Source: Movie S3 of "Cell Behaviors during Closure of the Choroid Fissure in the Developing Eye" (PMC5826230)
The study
The authors use confocal imaging of living zebrafish embryos to follow cells in and around the choroid fissure, a transient opening along the ventral retina and optic stalk whose nasal and temporal lips normally fuse between about 30 and 56 hours post-fertilization (hpf).

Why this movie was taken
To follow individual cells lining the fissure. Donor cells expressing membrane-targeted RFP (magenta, cell outlines) were transplanted at blastula stage into a host in which all nuclei carry H2B-GFP (green), so only scattered cells are magenta. No mutation or drug treatment is described for this movie. Single panel, with dorsal up as in the paper's figure; the small box at lower left is not explained and is probably a software view inset. Each image is a Z projection covering 6 µm, taken every 10 min, from 34 to 45.5 hpf according to the figure legend. The file has more frames than that interval would give, so frames are probably repeated or interpolated. No clock or scale bar is visible in the two frames checked.

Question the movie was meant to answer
What do the shape, surface and position of labelled cells lining the fissure do over time?

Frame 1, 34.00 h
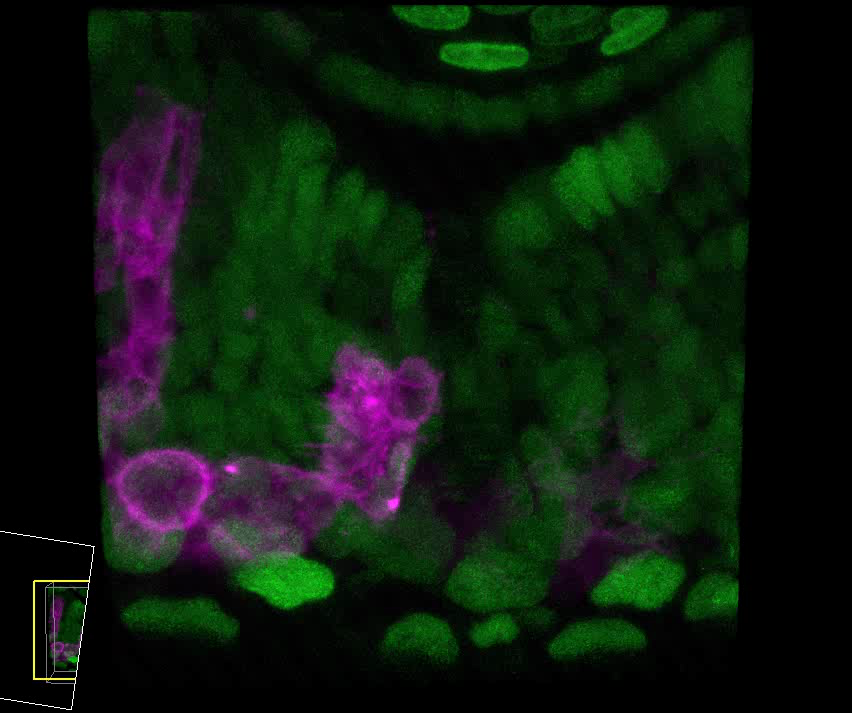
The choroid fissure is a ventral seam left when the optic cup folds, and it gives vessels and migrating periocular cells a route into the eye. Each lip is neuroepithelium that turns at its margin toward the pigmented epithelium. Other work shows that closure requires the lips to meet, the basement membrane between them to be lost, and the cells to re-form continuous epithelia across the seam. Mosaic membrane-RFP lets single outlines be followed here, asking whether lining cells stay smooth and fixed or change shape, extend protrusions and move.

At 34 h the fissure is still open or only loosely apposed: a dark cleft runs ventrally from beneath the lens between two retinal lobes of packed H2B-GFP nuclei. In one lobe, donor cells far from the cleft are long and narrow, as expected of neuroepithelium. A donor cluster at the lip is different, with rounded lobes facing the cleft and fine, filopodium-like processes, suggesting an active surface. Nearby, a large, smooth, round cell could be entering mitosis or be a periocular cell; its interior lacks clear nuclear label, so its chromosomes cannot settle this. Fainter RFP outside the opposite lip may mark periocular mesenchyme, while the flattened nuclei ventrally are probably surface ectoderm.

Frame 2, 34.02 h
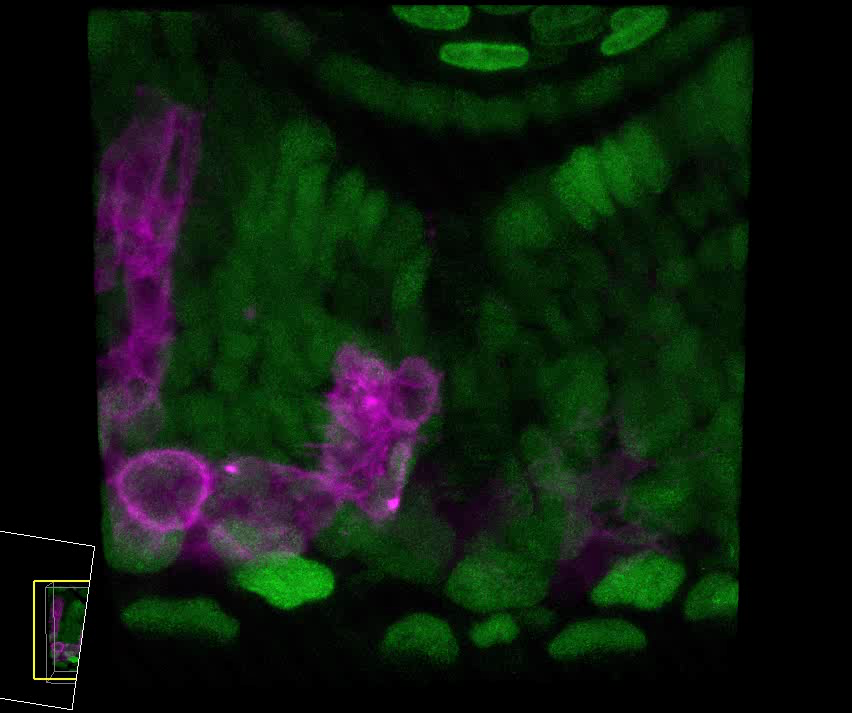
The fissure and its donor cells show no change here: the lip cluster keeps the same lobes and fine processes, the large round cell keeps its smooth outline, and the cleft is no narrower. The labelled step is only about a minute, well under the 10 min sampling, so this is probably the same acquisition repeated. The stillness therefore cannot be read as stable membrane or resting cells.

Filopodia in other embryonic tissues commonly extend and retract within minutes, so even true consecutive time points may catch different protrusions rather than the growth of one. Whether these lip processes are exploratory or lasting contacts, and whether the round cell divides or migrates, must wait for the next real time point.

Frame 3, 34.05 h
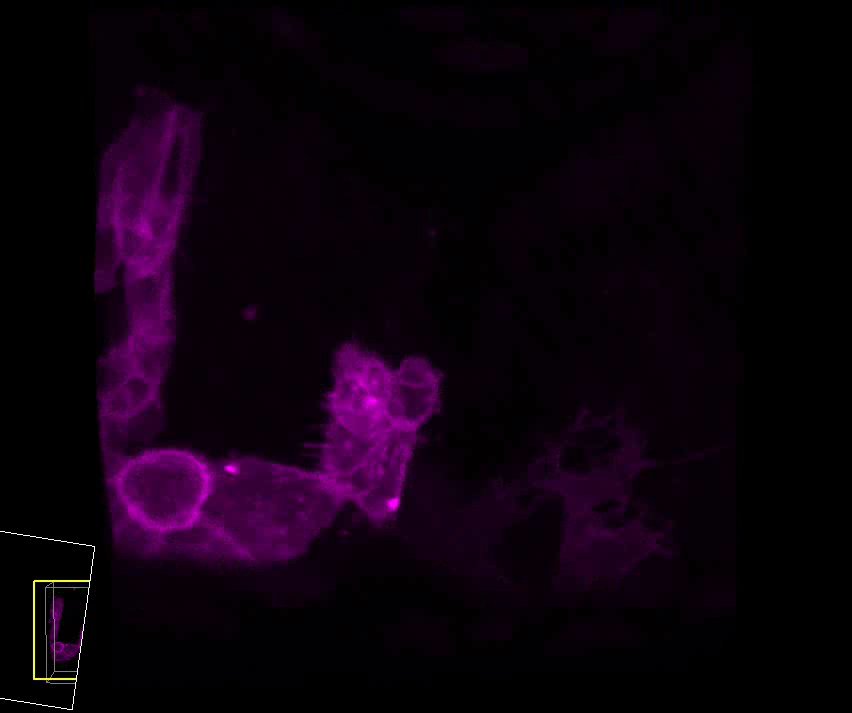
The fissure-lining cells have not moved or changed shape. The H2B-GFP nuclei vanish together in one step while every donor outline stays in place, so the nuclear channel was switched off and no nuclei were lost.

With membrane RFP alone, the cell surfaces are easier to judge. The lip cluster's clearest fine spikes point away from the cleft, toward unlabelled retinal neighbours, while its cleft-facing lobes carry only short ones. These cells may therefore be probing or anchoring to neighbours within their own lip, not only reaching across the gap. Across the cleft, the faint donor cell is lacy, with branching edges and one long, thin process. A still fainter, flat sheet of RFP continues from it through the ventral cleft to the base of the lip cluster, so a thin lamella probably already touches or overlaps the lip there. Both features fit migratory periocular mesenchyme, though shape alone cannot exclude a flattened cell of the opposite lip.

The round cell remains smooth and undivided. Donor cells probably lack H2B-GFP, so its missing nuclear label says nothing about mitosis.

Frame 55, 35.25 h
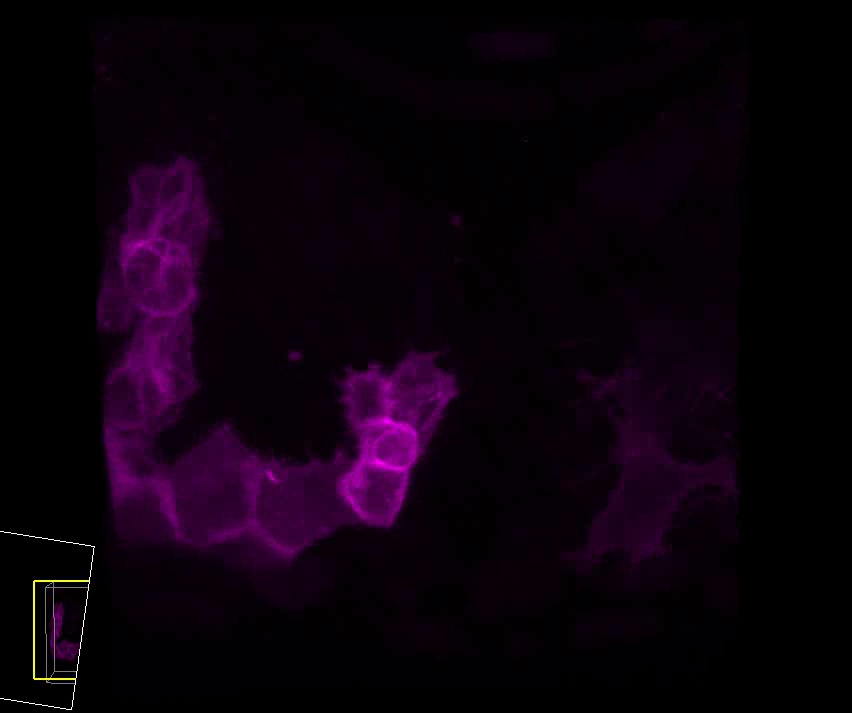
Donor cells along the fissure margin divide one after another while the lip cluster stays in place. The large round cell splits into two rounded, adjoining cells within one acquisition at 34.18 h, which fits cytokinesis and weakens its periocular reading. Its neighbour beside the lip then rounds up with a bright rim by 34.46 h, is two cells by 34.53 h, and both re-flatten. All become a sheet of broad polygons whose retina-facing edges extend fine, short-lived processes.

In the lip cluster, the early sideways spikes shrink and pointed projections appear dorsally, so its protrusions turn over and do not act as fixed anchors. Its ventral cell changes at 35.11 h from long and lacy to one smooth, bright-rimmed body, and by 35.25 h a crosswise boundary makes this two. That sequence is mitotic rounding followed by division, even without visible chromosomes.

Across the cleft, the faint sheet that reached the lip base withdraws by about 34.75 h, and the branched cell behind it keeps rebuilding its processes and shifts outward, as motile mesenchyme would. Fissure closure cannot be judged without the nuclei.

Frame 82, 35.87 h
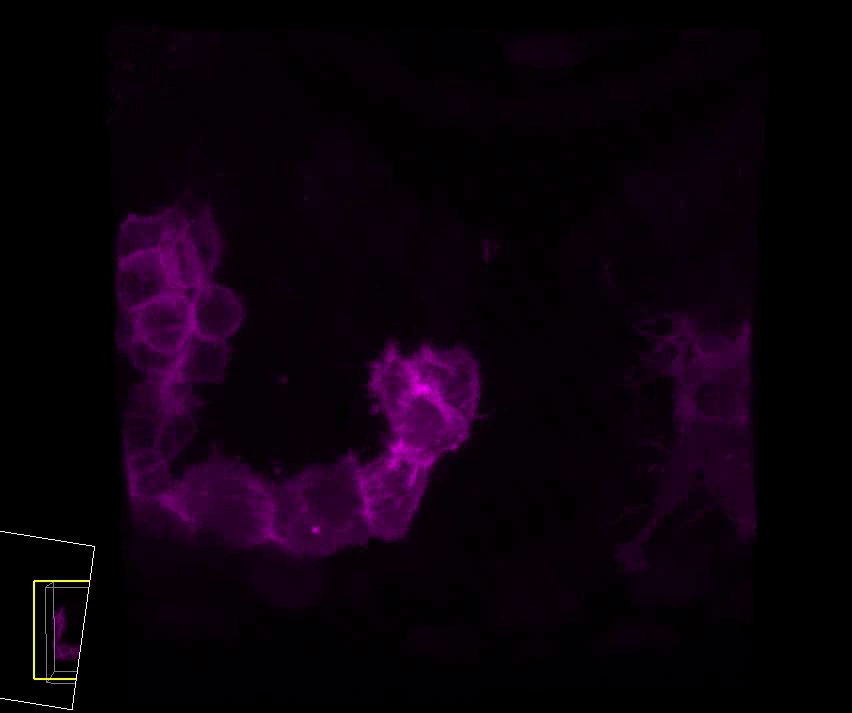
The two lip daughters relax from their rounded mitotic shape and rejoin their neighbours. They enlarge and lose their smooth rims within a few acquisitions. The ventral one then elongates into a wedge against the flat polygonal cells, and its membrane becomes textured, as expected when mitotic cortical tension falls and the daughter re-spreads.

Protrusions keep turning over. The cluster's dorsal tip carries one long spike from about 35.39 to 35.57 h, then returns to short ones, while the border between the polygonal cell and the wedge rises into a pointed process that has largely retracted by 35.87 h. Such brief probing probably relies on actin, which is unlabelled here.

In the retinal column, one round outline becomes two adjoining cells, another candidate division, but later changes may partly reflect cells entering the thin slab.

Across the cleft, the faint cell thins, then broadens with fine cleft-facing filopodia and a long ventral process. Its apparent outward travel is partly whole-tissue drift, so its remodelling is better evidence of motility than its position.

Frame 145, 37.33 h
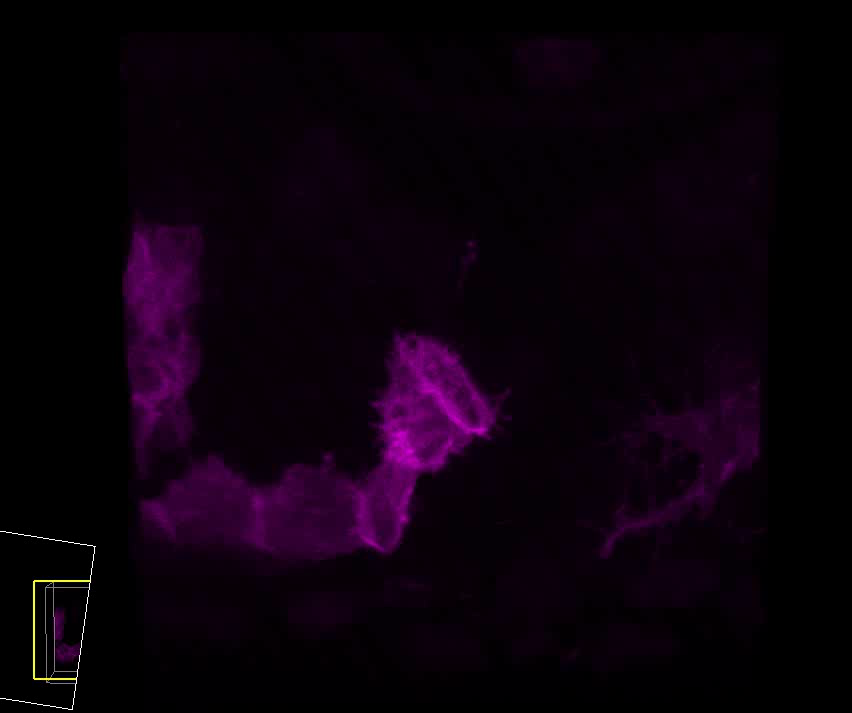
The lip cells are reorganising from a rounded cluster into elongated, closely apposed cells, probably as junctions and cortical actomyosin draw them back into epithelial form after their likely divisions. A bright oblique boundary, clear by 36.12 h, persists while the cell on its cleft side becomes narrow by 37.33 h. The wedge-shaped cell below it slims gradually, whereas the broad polygonal cells keep their shared border and change mainly at their retina-facing edges.

Protrusions remain brief: a dorsal lobe at 36.59 h sharpens into a spike by 36.84 h, then is gone by 37.33 h. Fine spikes now fan toward the cleft as well as toward retinal neighbours, so probing is not confined to the cells' own lip. The lip shows no clear advance beyond tissue drift, and nothing shows contact across the gap.

Across the cleft, the faint cell repeatedly rebuilds its branches and ends with a long process angled toward the ventral cleft, consistent with exploratory mesenchyme. In the retinal column, a round outline appears ventrally at 36.84 h and is later lost; mitosis or passage through the slab could explain it.

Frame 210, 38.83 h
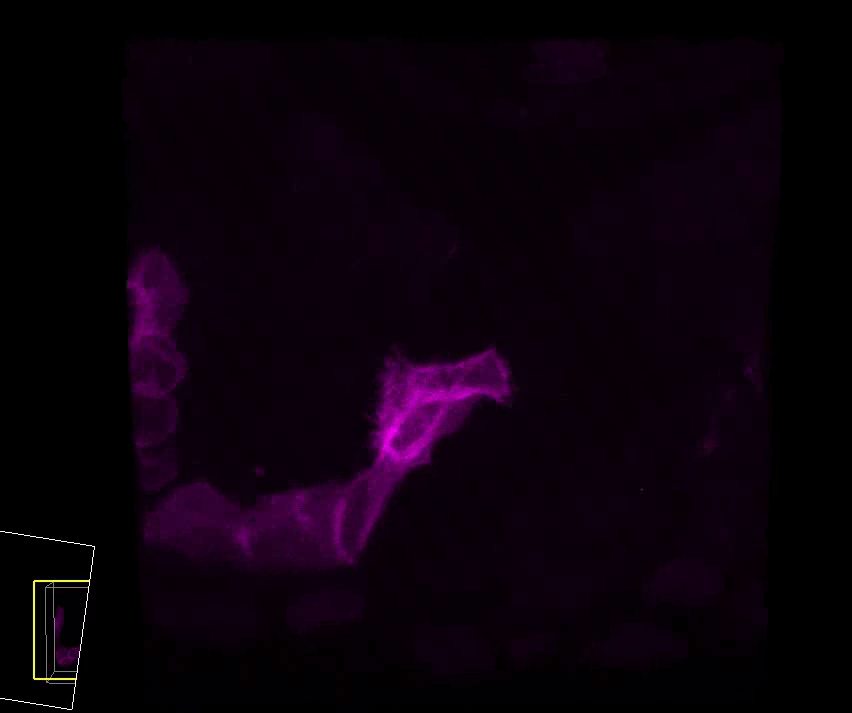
The lip cells are turning from a compact cluster into a chain stretched toward the cleft. Between 37.58 and 38.06 h, the cleft-side cell swings its long axis from oblique to nearly crosswise and tapers to a point. By 38.32 h the point has become a blunt end on a narrow arm, and this persists to 38.83 h. The tip gains little ground after 38.06 h, so narrowing and reorientation account for much of the change. The concave flanks suggest tension, and the blunt end may be pressing on unlabelled tissue, but fusion cannot be judged.

Below it, the wedge cell thins into a tilted spindle that keeps contact with both the cluster and the polygonal cells. A forked dorsal process lasts from about 37.83 to 38.57 h before shortening, so not every protrusion is as brief as the earlier ones.

Across the cleft, the faint cell changes branches and is nearly gone by 38.83 h, having probably migrated out of the slab. In the retinal column, a large smooth round cell at 37.58 h soon disappears, another candidate mitosis. The later stack of rounded outlines could equally be columnar cells cut at a new angle.

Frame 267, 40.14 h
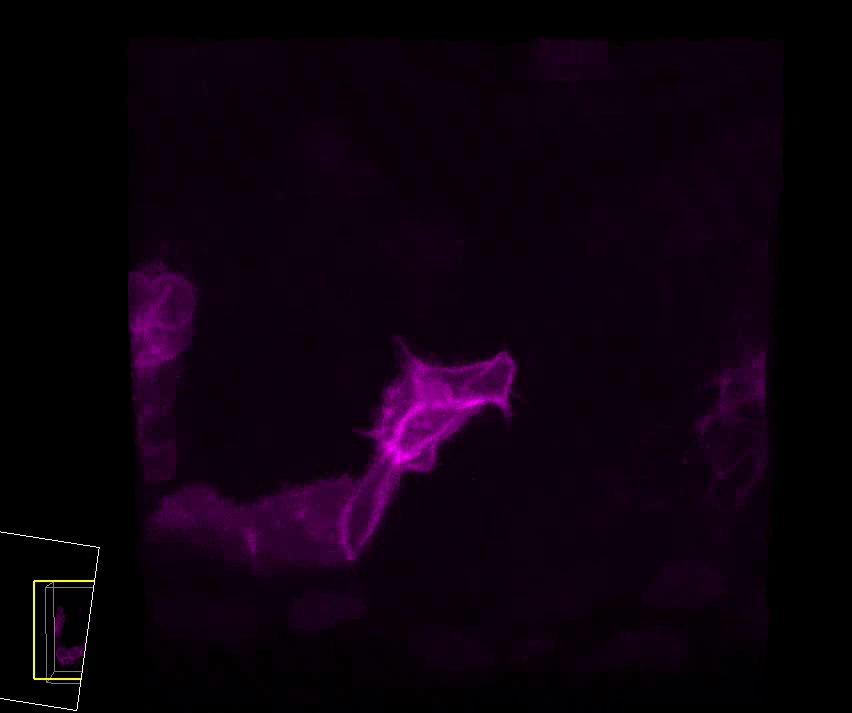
The lip cells keep their chain and remodel within it without advancing. The cleft-side arm loses its flared end, is tapered around 39.2 h, and ends ragged and fairly blunt by 39.9 h, its tip hardly further into the cleft. Meanwhile the retina-facing side rounds up and bristles with short spikes, smooths by about 39.6 h, then becomes rough with spikes again, probably reflecting cycles of actin protrusion and cortical tension. Boundaries inside the cluster repeatedly converge near the spindle cell, which stays attached, suggesting a lasting adhesive site.

A fine filament hangs below the arm at about 39.62 h. Bright, thread-linked RFP bodies then lie in the ventral cleft from about 39.68 to 39.80 h, shrinking before they vanish. They could be membrane shed by the arm, remnants of a dying donor cell or debris carried by a phagocyte; their source is not visible.

Across the cleft, a faint branched cell reappears and spreads toward the gap through 39.9 h, so the earlier disappearance was temporary or another cell arrived. The flared arm and refilled retinal column at 40.14 h are not new behaviour: that frame matches the cells near 38.65 h and follows a held image.

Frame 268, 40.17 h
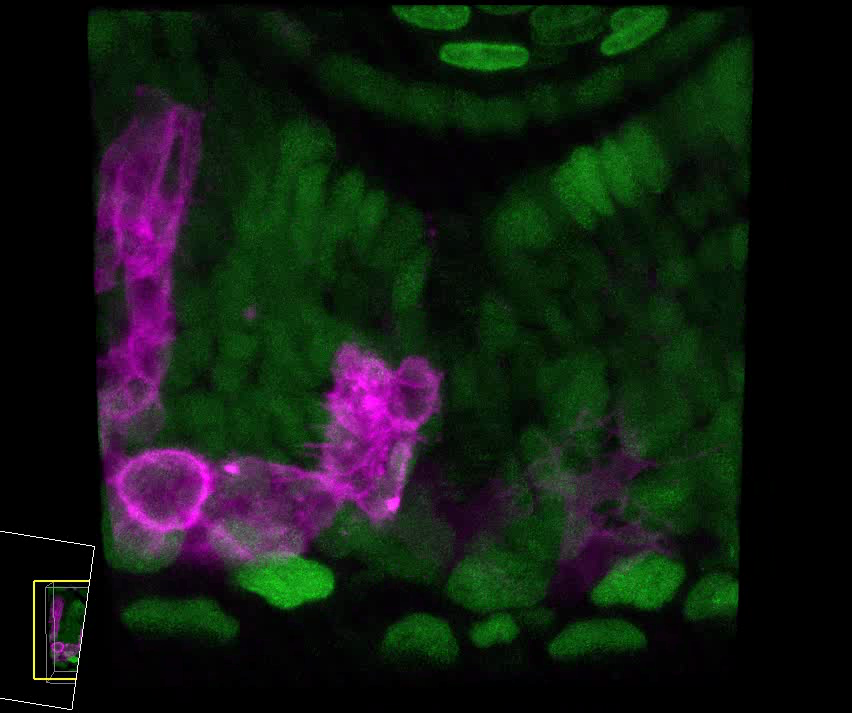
The lip cells have not reverted to their early state; the sequence has almost certainly restarted with the nuclei shown. Within one step, the stretched chain and spindle cell are replaced by the compact, lobed cluster, the undivided round cell and the long retinal column seen at 34 h. Daughter cells do not re-fuse, and neuroepithelial cells could not re-form all these shapes together in about two minutes.

This changes the earlier timing: if the RFP-only pass covered the whole recording, its last frame was near 45.5 hpf, and its divisions and protrusion changes took roughly twice as long as stated.

The starting anatomy is useful again. Packed H2B-GFP nuclei line both retinal lobes, with a dark cleft between them beneath the lens, so the donor cluster sits at an unfused or loosely apposed margin. The lacy cell opposite lies ventrally among sparser nuclei, fitting periocular mesenchyme. A second pass with nuclei may show whether the later cleft-directed arm actually meets the opposite lip.

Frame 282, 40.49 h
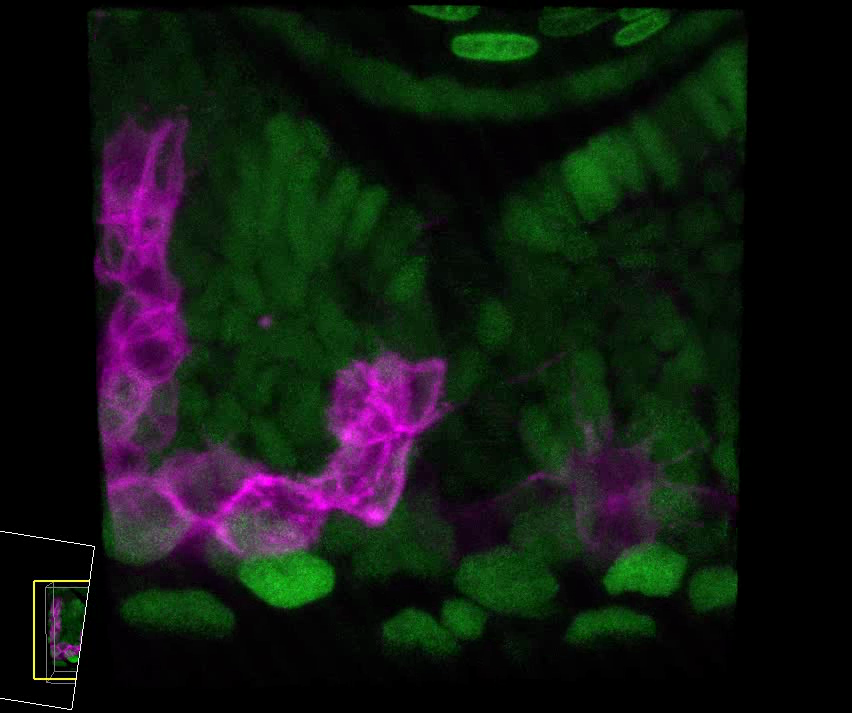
The round donor cell's division replays here, and the nuclear channel helps interpret it. The cell stays smooth, then by 40.30 h is two rounded, adjoining cells that soon flatten against their polygonal neighbour. No condensed H2B-GFP chromosomes appear in it. The lip cluster likewise coincides with a hole among the host nuclei, as expected if donor cells lack H2B-GFP.

Just dorsal to the lip cluster, a host nucleus turns granular, then becomes a compact bar at 40.30 h that is soon gone. This resembles prometaphase and metaphase, suggesting proliferation beside the open fissure.

The ventral cleft is not empty. A faint RFP sheet, with a brighter upper edge at 40.23 h, runs from the mesenchyme-like cell to the base of the lip cluster and persists to 40.49 h. A flat lamella probably touches or overlaps the lip, although the 6 µm projection cannot prove contact. Dorsal to it, a fine process from the lip's cleft-side corner nearly lines up with a strand from the opposite side, but continuity is unproven. The lip cells lose their sideways spikes and gain sharper shared boundaries, probably by tightening cortex and junctions. The mesenchyme-like cell becomes compact with radiating processes.

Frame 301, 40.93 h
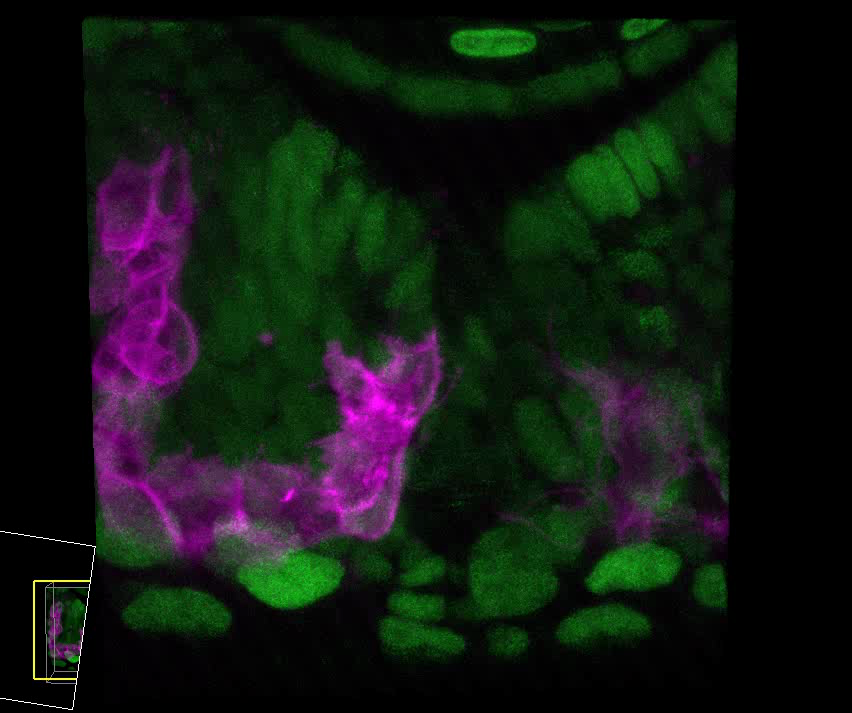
A second donor cell, the polygonal neighbour between the earlier daughters and the lip, divides here. It rounds up fully by 40.56 h, is two smaller cells by 40.60 h, and these spread back into the polygonal sheet by 40.70 h. A compact RFP spot in the upper one persists to 40.93 h and may be a midbody remnant, though a membrane-rich vesicle could look the same. In the retinal column, round outlines gain internal boundaries, consistent with further divisions or overlapping cells.

A host cell at the ventral tip of the lip probably enters mitosis too. Its broad, smooth nucleus turns granular by 40.81 h and more compact by 40.88 h, and smaller bodies lie there at 40.93 h, but the crowd of nuclei hides the split.

The lip cluster's dorsal lobes give way to a concave edge between two pointed horns, while its slender ventral part broadens. A bleb at its ventral tip is gone by 40.67 h. The cleft-directed process disappears within one step. Across the cleft, the faint sheet draws back from the lip base and is gone by about 40.74 h, while the mesenchyme-like cell rebuilds its branches. Their overlap was therefore transient.

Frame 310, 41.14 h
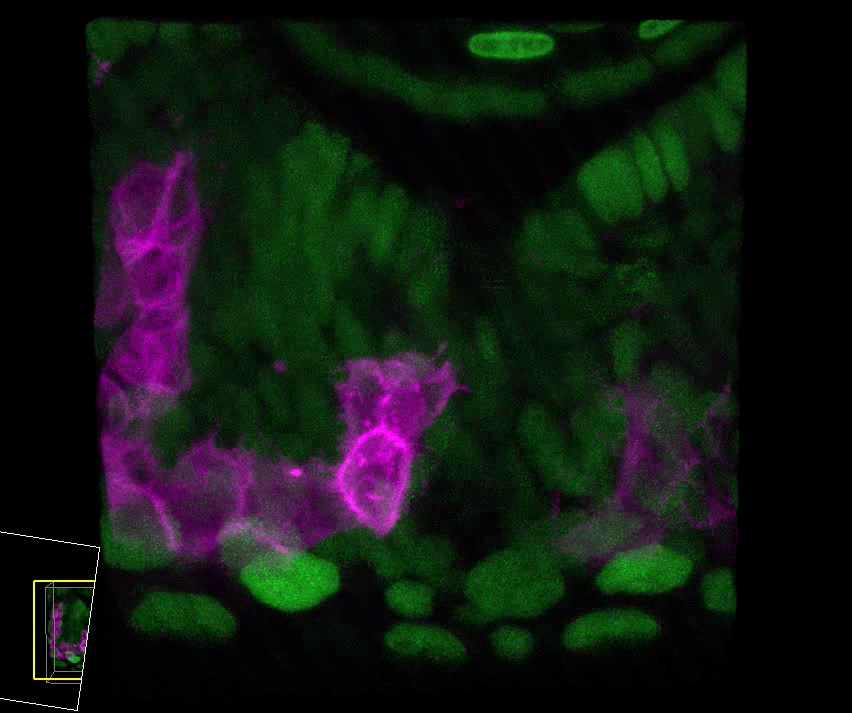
The ventral lip cell abruptly rounds up at the end of this interval, probably entering mitosis. It stays long and textured, with fine spikes toward the retina, through 41.11 h. By 41.14 h, one acquisition later, it is a compact body with a smooth, bright rim, tapering ventrally. Mitotic cells generally detach from much of their surroundings and stiffen their actomyosin cortex; here the spikes are lost. A curved internal membrane could be an early partition or an overlapping cell, so division is not yet shown.

The dorsal lip cells fill the notch between their horns and form short-spiked lobes, while the cleft-side corner grows a pointed process that stops short of the opposite lip. The polygonal cells briefly extend long retina-facing filopodia at 41.07 h, then reshape that edge. Their compact RFP spot persists, compatible with a midbody remnant.

In the retinal column, the large round outline is gone by 41.00 h, leaving stacked cells, consistent with daughters re-spreading. Across the cleft, the mesenchyme-like cell withdraws its dorsal process.

